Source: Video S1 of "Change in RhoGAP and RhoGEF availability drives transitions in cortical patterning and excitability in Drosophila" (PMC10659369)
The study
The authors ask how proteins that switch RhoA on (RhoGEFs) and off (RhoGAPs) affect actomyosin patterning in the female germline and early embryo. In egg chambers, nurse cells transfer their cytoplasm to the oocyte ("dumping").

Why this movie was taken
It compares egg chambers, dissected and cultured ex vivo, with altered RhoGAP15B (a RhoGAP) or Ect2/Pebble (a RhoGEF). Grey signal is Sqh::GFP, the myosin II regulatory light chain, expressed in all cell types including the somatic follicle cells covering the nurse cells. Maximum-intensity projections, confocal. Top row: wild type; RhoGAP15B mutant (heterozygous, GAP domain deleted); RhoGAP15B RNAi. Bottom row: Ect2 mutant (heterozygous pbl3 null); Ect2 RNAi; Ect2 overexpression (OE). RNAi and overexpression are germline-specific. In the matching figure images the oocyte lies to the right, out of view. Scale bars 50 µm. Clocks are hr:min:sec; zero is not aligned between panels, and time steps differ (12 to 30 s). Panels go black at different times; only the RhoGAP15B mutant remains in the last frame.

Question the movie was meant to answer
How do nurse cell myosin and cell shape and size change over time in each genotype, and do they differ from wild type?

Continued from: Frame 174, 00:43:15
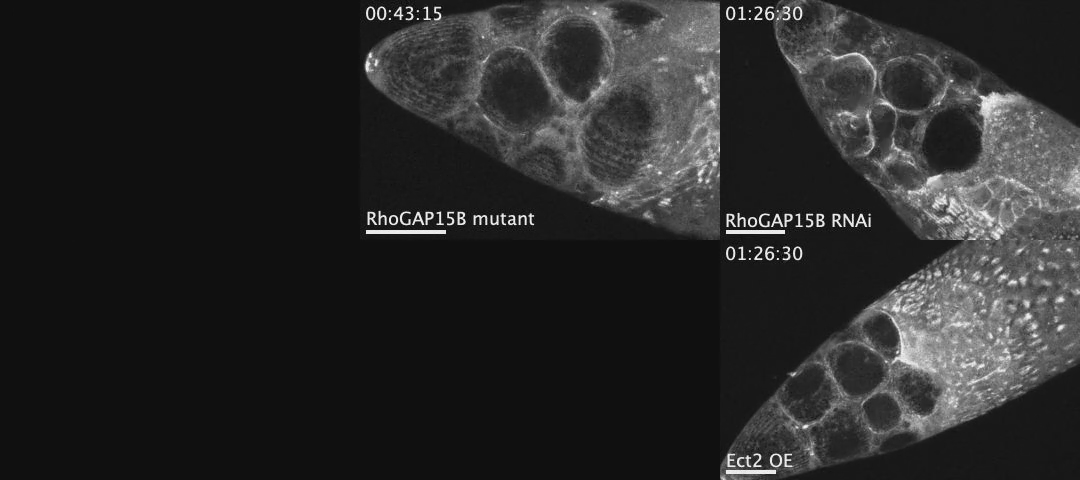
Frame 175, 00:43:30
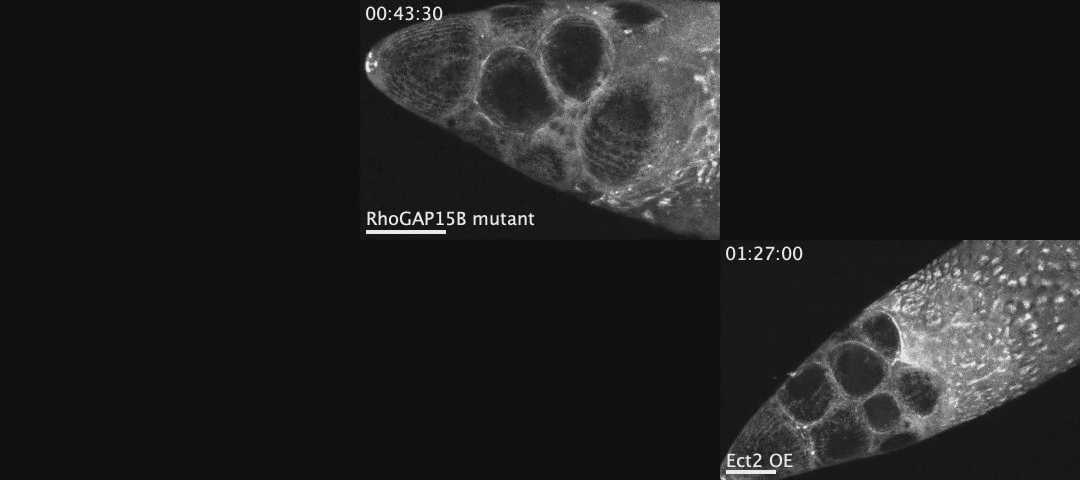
The RhoGAP15B RNAi recording ends here at about 1:26:30, so its blank panel is not an outcome. When last seen, its small nurse cells were crumpled within bright Sqh::GFP arcs. The large cell against the oocyte was round and had lost about a third of its starting area, nearly all in the first 45 minutes. Early shrinkage with even myosin rings was therefore followed by about an hour of vigorous cortical reshaping that did not finish emptying the chamber. Depleting this RhoGAP clearly does not prevent contraction or moving myosin arcs. The stalled end could mean that RhoA is switched off too poorly for contraction to give net transfer, but that is a guess: wild type was followed for only 18 minutes and had not emptied either, ex vivo culture could slow dumping, and a tagged-Ect2 chamber in the same study (Video S2) also keeps a large oocyte-adjacent cell while smaller middle cells empty.

Ect2 OE nurse cells keep their sizes and continuous rims over 30 seconds, and RhoGAP15B mutant cells stay rounded and separated over 15 seconds. Neither starts a travelling arc, and such short intervals say little about slow emptying.

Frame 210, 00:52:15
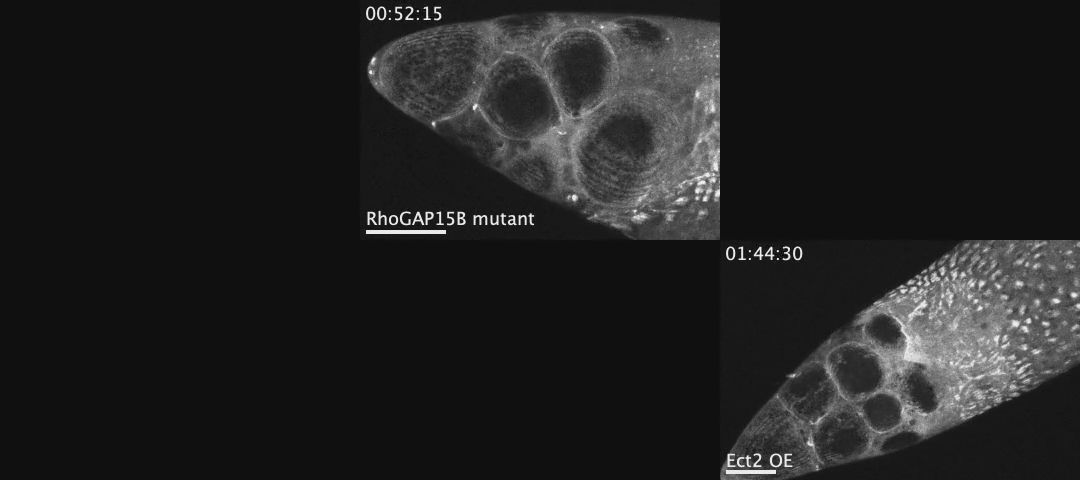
The RhoGAP15B-mutant nurse cells change contact and shape without further clear emptying: the central cells stay near half their starting area. The lower central cell first bulges to a corner toward the upper central cell, then the two press together by about 46:30 along a strong Sqh::GFP border with a brief focus at its end. By about 50 minutes the outlines are rounder, small myosin-poor pockets, possibly blebs, appear at the upper cell's end, and a bright focus flares beside the tip cell at 51:15. This fits local rises in cortical tension followed by relaxation, probably from small changes in RhoA activity, since no myosin arc travels. The striations over the oocyte-adjacent and tip cells curve with each cell's outline and crowd together toward its edge, as expected if successive optical sections cut a domed cortex, so they are weak evidence for bundles.

In Ect2 OE, shrinkage is uneven over 17.5 minutes: the two cells nearest the oocyte lose about 15%, while the central cells change by less than a tenth, consistent with slow local transfer to the oocyte, although a shift in depth is possible. Foci brighten on the tip cell's border from about 1:37:30 and keep flickering there, so cortical myosin is now flaring locally without becoming an arc.

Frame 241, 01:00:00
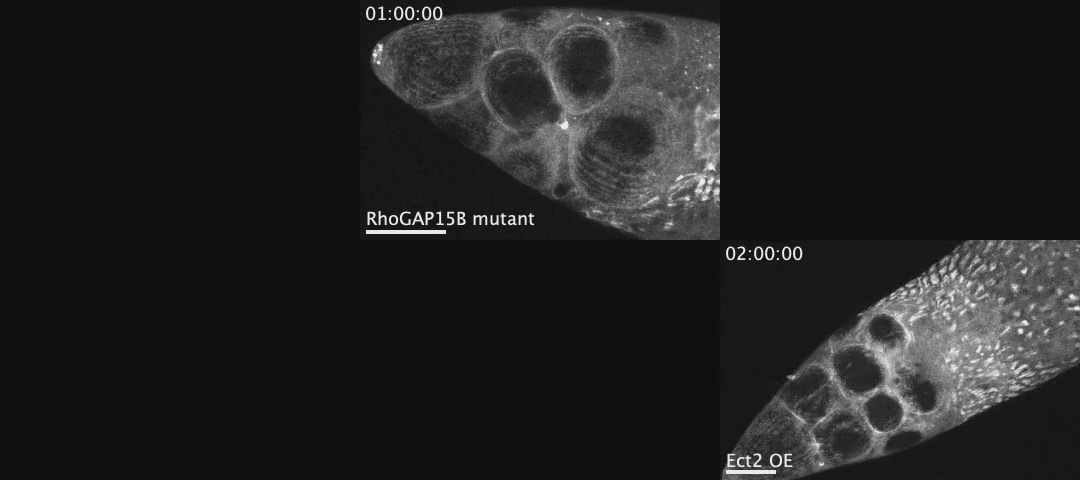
The Ect2 OE nurse cells are entering a more contractile phase as they continue to empty. From about 1:47 Sqh::GFP gathers in short arcs that change place within a few minutes: on the tip cell's border, then along the upper side of the lower nurse cell by about 1:53, then under the cell nearest the tip by about 1:57. The small central cell turns from round to square and back twice as its brightest side changes, and is round again by 1:57:30. These arcs are weaker and less mobile than in wild type, but they show that the cortex can contract locally, probably through patchy RhoA activation. Rims facing the oocyte also become thicker and hazier, though follicle cells pushing between the nurse cells could cause that. The oocyte-adjacent cell has shrunk and lost definition.

The RhoGAP15B-mutant cells keep cycling between contact and rounding without clear emptying. The lower central cell extends a blunt lower end by 56:00, with a focus on its opposite edge, then rounds within about 90 seconds. By 57:45 a small myosin-poor pocket lies at the end of its border with the upper central cell, and a bright focus forms there by 59:30 and persists to 1:00:00. This could be a small bleb being retracted, or a local RhoA pulse that does not spread.

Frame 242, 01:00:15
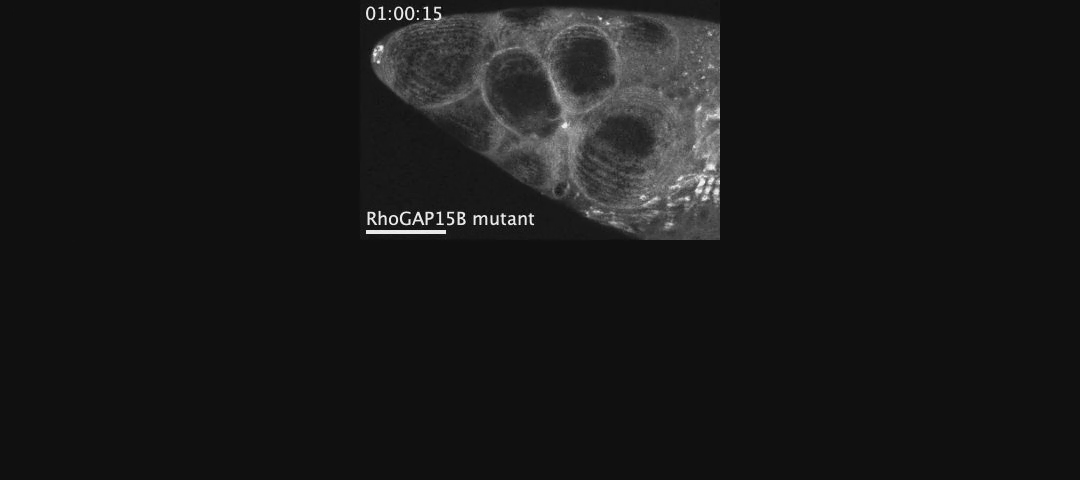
The Ect2 OE recording ends here at 2:00:00, so its blank panel is not an outcome. When last seen, its nurse cells were rounded and not empty, but the largest central cell and the oocyte-adjacent cell had lost about two thirds of their projected area and the small central cell more than half, much of it before the cortex became visibly patchy. In the last quarter of an hour, short Sqh::GFP arcs shifted between borders, weaker and less mobile than in wild type. In this chamber, extra germline Ect2 was therefore compatible with substantial transfer but did not produce wild-type-like waves within two hours. Its RhoA activity may have been too uniform to form them, though the chamber could also simply have started earlier in dumping or been slowed by culture.

In the RhoGAP15B mutant, the contraction at the end of the shared central border is already relaxing: within 15 seconds the myosin focus shrinks and dims, and the lower central cell's end beside it broadens slightly. This fits a brief, local event, a RhoA pulse or bleb retraction, that does not spread. The other nurse cells keep their size, so no emptying is measurable over this interval.

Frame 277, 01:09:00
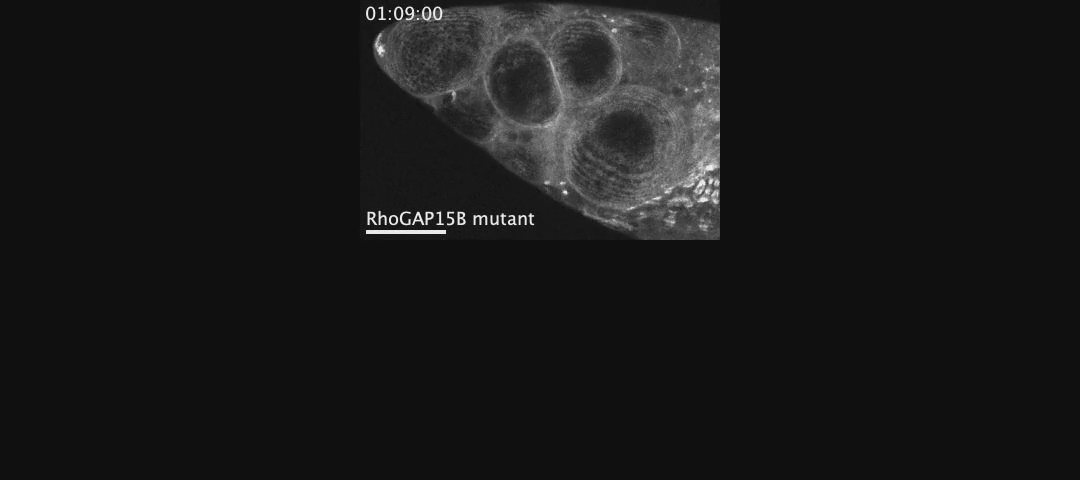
The RhoGAP15B-mutant lower central nurse cell appears to extend and retract a large bleb. By 1:01:45 a myosin-poor pocket lies just outside its intact Sqh::GFP rim, where the focus had flared. By 1:03:15 that dividing rim has gone and the pocket is a necked lobe of the cell, with myosin at its outer edge. The lobe broadens into the cell, tapers by 1:06:00 and is absorbed into a smooth contour by 1:09:00. This order fits membrane detaching under pressure, the old cortex disassembling, and a new actomyosin cortex pulling the lobe back, although a fluid gap or neighbouring cell could have made the initial pocket. Myosin also tightens along the border with the upper central cell, and the central cells keep their area.

Small bright rings and foci come and go near the outer surface, possibly smaller blebs from germline or follicle cells.

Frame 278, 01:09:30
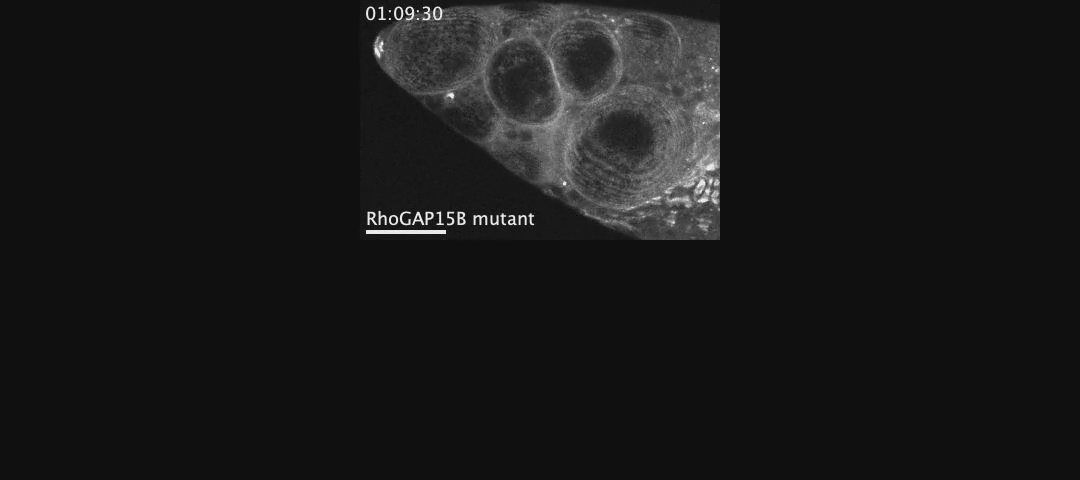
The RhoGAP15B-mutant nurse cells hold their shape and size over these 30 seconds, so the cortex is balanced against cell pressure for the moment. The lower central cell keeps the smooth contour it regained after the probable bleb, and its Sqh::GFP stays concentrated along the border with the upper central cell, so tension there outlasts the retraction.

Only small structures near the outer surface turn over. Below the tip cell, a hook-shaped myosin focus condenses into a compact, brighter spot, while two of three foci beside the oocyte-adjacent cell disappear. This fits small blebs retracting or brief contractile pulses, in either nurse cells or follicle cells.

Over more than an hour, the two central cells lost about half their projected area, nearly all of it in the first 40 minutes while their myosin was fairly even. Local flares and blebs then came with little further shrinkage and no clear travelling arc. Early transfer was therefore substantial but stalled short of emptying. Because this chamber probably began earlier in dumping than wild type and retains one normal RhoGAP15B copy, the difference cannot be assigned to genotype from this chamber alone.

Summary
Nurse cells push cytoplasm through ring canals to the oocyte, first probably by pressure and then with cortical actomyosin contraction under RhoA control. Times are panel clocks; sizes are projected areas. Wild-type nurse cells moved Sqh::GFP arcs around their cortex for nearly 18 minutes with little net change in the central and oocyte-adjacent cells, though a lower cell nearer the tip may have lost about a fifth. In RhoGAP15B RNAi, the smaller central cell lost about three quarters by 26 minutes within an even myosin ring; rings then broke into foci and moving arcs, and cells crumpled and apparently refilled until 1:26:30, while the oocyte-adjacent cell lost about a third. RhoGAP15B-mutant central cells lost about half, nearly all by 40 minutes, then showed local flares and a probable bleb (1:01–1:09). In the Ect2 mutant the larger central cell lost about two fifths in 26 minutes. Ect2 RNAi cells had faint borders, lost up to a quarter early, then reshaped reversibly to 43 minutes. Ect2 OE cells lost about half to two thirds over two hours, with short shifting arcs only at the end.

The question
Partly. One chamber per genotype, different starting stages and unequal durations prevent firm genotype effects. Every manipulated chamber shrank, so none blocked early transfer; the early pace was similar in RhoGAP15B RNAi and the Ect2 mutant (both about a third in 12 minutes). The clearest differences are in myosin. In wild type its unevenness around a cell averages about a third of the mean. RhoGAP15B RNAi starts near a tenth and climbs to almost the wild-type level, so contraction there looks late rather than absent; its 30-second sampling, against 12 in wild type, can make arcs look more fragmented. Ect2 OE and both heterozygotes vary much less over time and show only local flares or, late in OE, short arcs. Ect2 RNAi has the faintest borders and little shrinkage after 12 minutes. No chamber is seen to empty, so completion and dumping rate cannot be compared with wild type.

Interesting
1. Cytoplasm may slosh between nurse cells. In Ect2 RNAi, a small cell vanished and returned about every five minutes as its larger neighbour widened and narrowed, while the central cell stayed constant, which argues against focus drift. RhoGAP15B RNAi cells also appeared to refill. Moderate confidence, since local tilting could contribute. Test with tracked cytoplasmic particles and full-volume imaging.

2. A RhoGAP15B-mutant nurse cell probably blebbed and retracted (1:01:45–1:09:00), with myosin at the lobe's outer edge. Pressure may locally exceed membrane–cortex attachment. Moderate to low confidence, because a fluid gap is possible. Image a germline membrane marker, F-actin and a RhoA sensor together, in several chambers including wild type.

3. Most shrinkage came before myosin became mobile (RhoGAP15B RNAi to 26 minutes, RhoGAP15B mutant to 40 minutes), and shrinkage slowed or reversed once flares and arcs appeared. Contraction may serve mainly the last stage, or these chambers may have stalled in culture. Confident in the order, unsure of the cause. Follow several wild-type chambers from before dumping to completion, measuring cell volume and myosin together.

